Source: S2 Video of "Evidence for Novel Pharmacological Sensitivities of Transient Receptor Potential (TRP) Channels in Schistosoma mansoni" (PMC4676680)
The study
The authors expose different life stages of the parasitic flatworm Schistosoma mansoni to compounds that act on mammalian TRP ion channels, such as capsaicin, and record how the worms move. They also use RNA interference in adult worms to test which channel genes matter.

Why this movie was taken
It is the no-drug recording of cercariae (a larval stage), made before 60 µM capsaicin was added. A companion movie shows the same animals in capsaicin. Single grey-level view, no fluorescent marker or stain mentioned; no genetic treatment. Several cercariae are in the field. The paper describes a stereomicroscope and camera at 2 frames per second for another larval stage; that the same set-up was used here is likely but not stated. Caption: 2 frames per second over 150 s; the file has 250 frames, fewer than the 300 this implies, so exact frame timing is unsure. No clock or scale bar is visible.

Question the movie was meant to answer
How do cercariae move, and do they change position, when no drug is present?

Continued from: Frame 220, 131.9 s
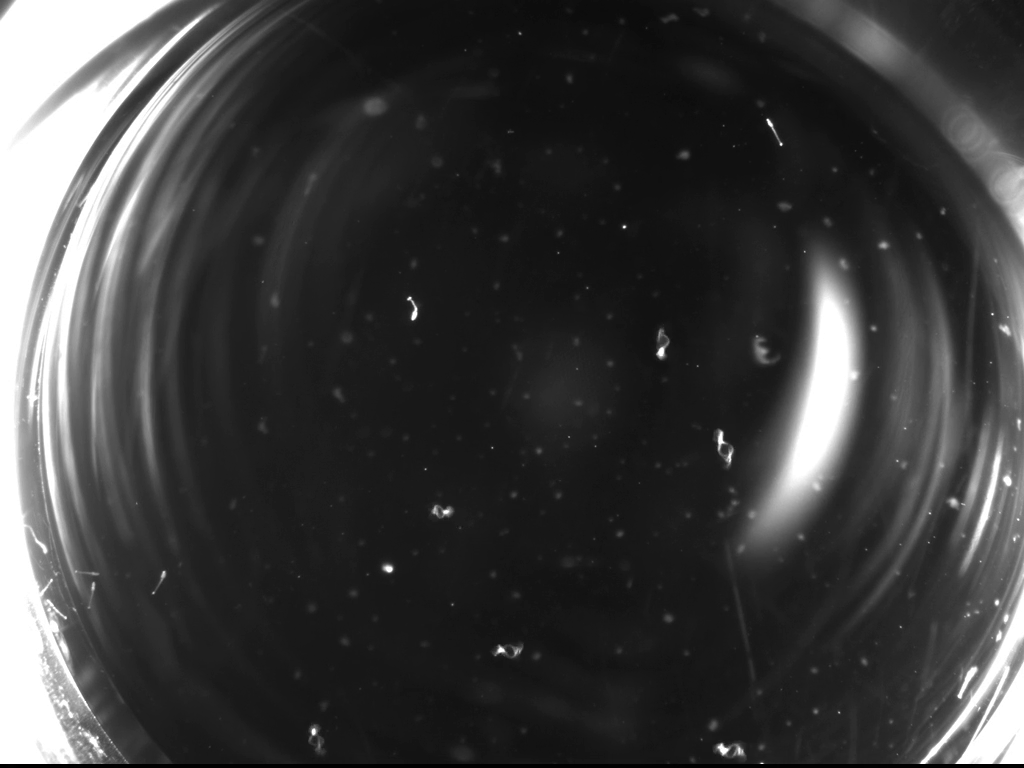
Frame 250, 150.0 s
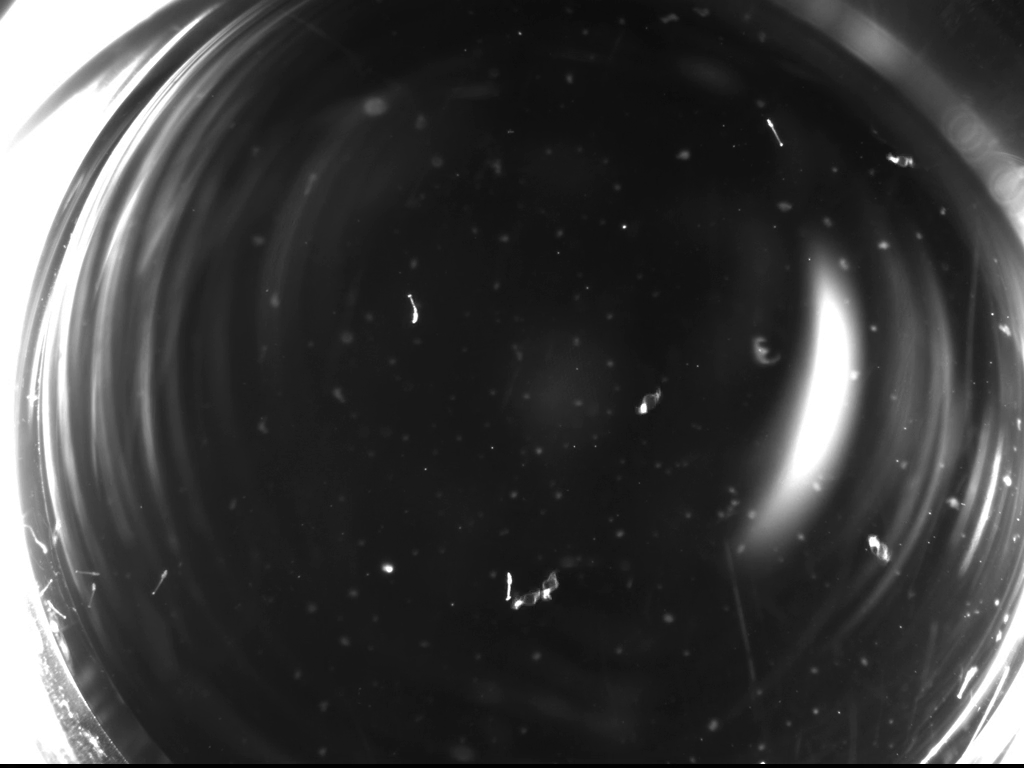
At the end of the drug-free recording the cercariae still mix sustained swimming with short rests, so their tail muscle and its nervous control show no obvious decline over 150 s. The right-hand swimmer turned anticlockwise through about three-quarters of a loop, and the central one through roughly two-thirds. The upper-right starter lay nearly still and looked progressively shorter until about 147 s, then swam off, curving first anticlockwise and then clockwise near the dish edge, so the turning bias still has exceptions.

In the lower centre, one swimmer stopped by 148.8 s with its stem straight and fork leading. Two beating neighbours then passed within about a larval length, yet it stayed at rest, so nearby fluid disturbance does not reliably restart the motor. The three probably met because their paths crossed; attraction is not shown.

The left-of-centre larva has straightened its tail without leaving its spot, and the long-immobile upper-right and edge larvae remain still. Capsaicin effects must therefore be judged against a baseline of local circling, pauses and some immobile animals.

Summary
Schistosome cercariae swim mostly in tail-first bursts: tail muscle bends the stem rapidly from side to side, the fork leads and the body trails. From 0.0 to 3.6 s, several larvae travelled this way while others lay straight and still. By 4.2 s one had paused, and through 29.5–150.0 s individuals switched repeatedly between bursts and rests. Pauses lasted from about a second to longer rests, probably because the nervous system gates drive to the tail muscle. One larva left of centre rested through close passes near 16–19 s and 28 s. At about 53 s it beat its tail, apparently moved body-first for about one and a half lengths, and settled again; from about 54 s a larva stayed at that spot to the end, hooking its tail at times from about 99 s without travelling. Swimmers mostly curved anticlockwise, often in small separate circles taking roughly 4–5 s: about nine in ten sizeable heading changes went that way. Clockwise exceptions include a nearly full loop at about 95–100 s, a starter at 102–105 s and a late turn at 148–150 s. The upper-right larva and those resting along the edge never swam. Swimming had not obviously declined by 150.0 s, although most individuals could not be followed throughout.

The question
Without drug, cercariae move by tail-first bursts separated by rests, and active animals clearly change position. The 0.0–3.6 s frames show sustained travel of several larval lengths; 29.5, 54.8 and 80.7 s show stops and restarts; 131.9 and 150.0 s show that swimming persists. Every fifth step is nearly doubled, as expected if the file drops one in six frames of a 2 frames-per-second, 150 s recording. On that timing swimmers cover roughly 2.5 of their own lengths per second as seen from above. The movie answers the question clearly for active larvae, but only partly for the population. Some animals never left their places and may be quiescent, attached or dead. Tail-beat frequency is unresolved at this frame rate, and there is no scale bar for absolute speeds. The movie alone says nothing about capsaicin; it supplies the baseline for comparison.

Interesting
1. Most swimmers circled anticlockwise around separate centres. Circular swimming is a recognised S. mansoni pattern in dishes (PMC2632657), but the shared direction could reflect body rotation coupled to drag at the dish floor or water surface. I am fairly confident of the bias but unsure of its cause. Three-dimensional tracking, or comparing larvae near the floor with larvae near the surface, would test it: rotation-driven circling should reverse between the two.

2. Nearby swimmers did not reliably start resting larvae. At about 16–19 s a swimmer crossed the left-of-centre larva and stopped twice almost touching it without dislodging it, and a resting larva stayed put at 148.8–150.0 s. Rest may be protected from weak mechanical input, saving glycogen. My confidence is moderate, since depth is unknown. Three larvae started together near 102 s and again near 128 s, but with several resting at once and frequent starts, such clusters may be chance. Calibrated water pulses and vibration, in constant light, would test both points.

3. The left-of-centre larva flexed its tail without travelling between about 99 and 132 s, after what looked like a body-first move. In other work, body-first swimming is associated with attachment, attached S. mansoni curl their tails with the body anchored, and they spend about half their time attached in a dish (PMC2632657). Attachment by sucker or secretion is therefore my favoured explanation, with moderate confidence; weak motor drive remains possible. Because the companion capsaicin recording also shows larvae bending their tails in place, baseline attachment should be scored separately. High-speed side views and non-stick dishes would separate these explanations.

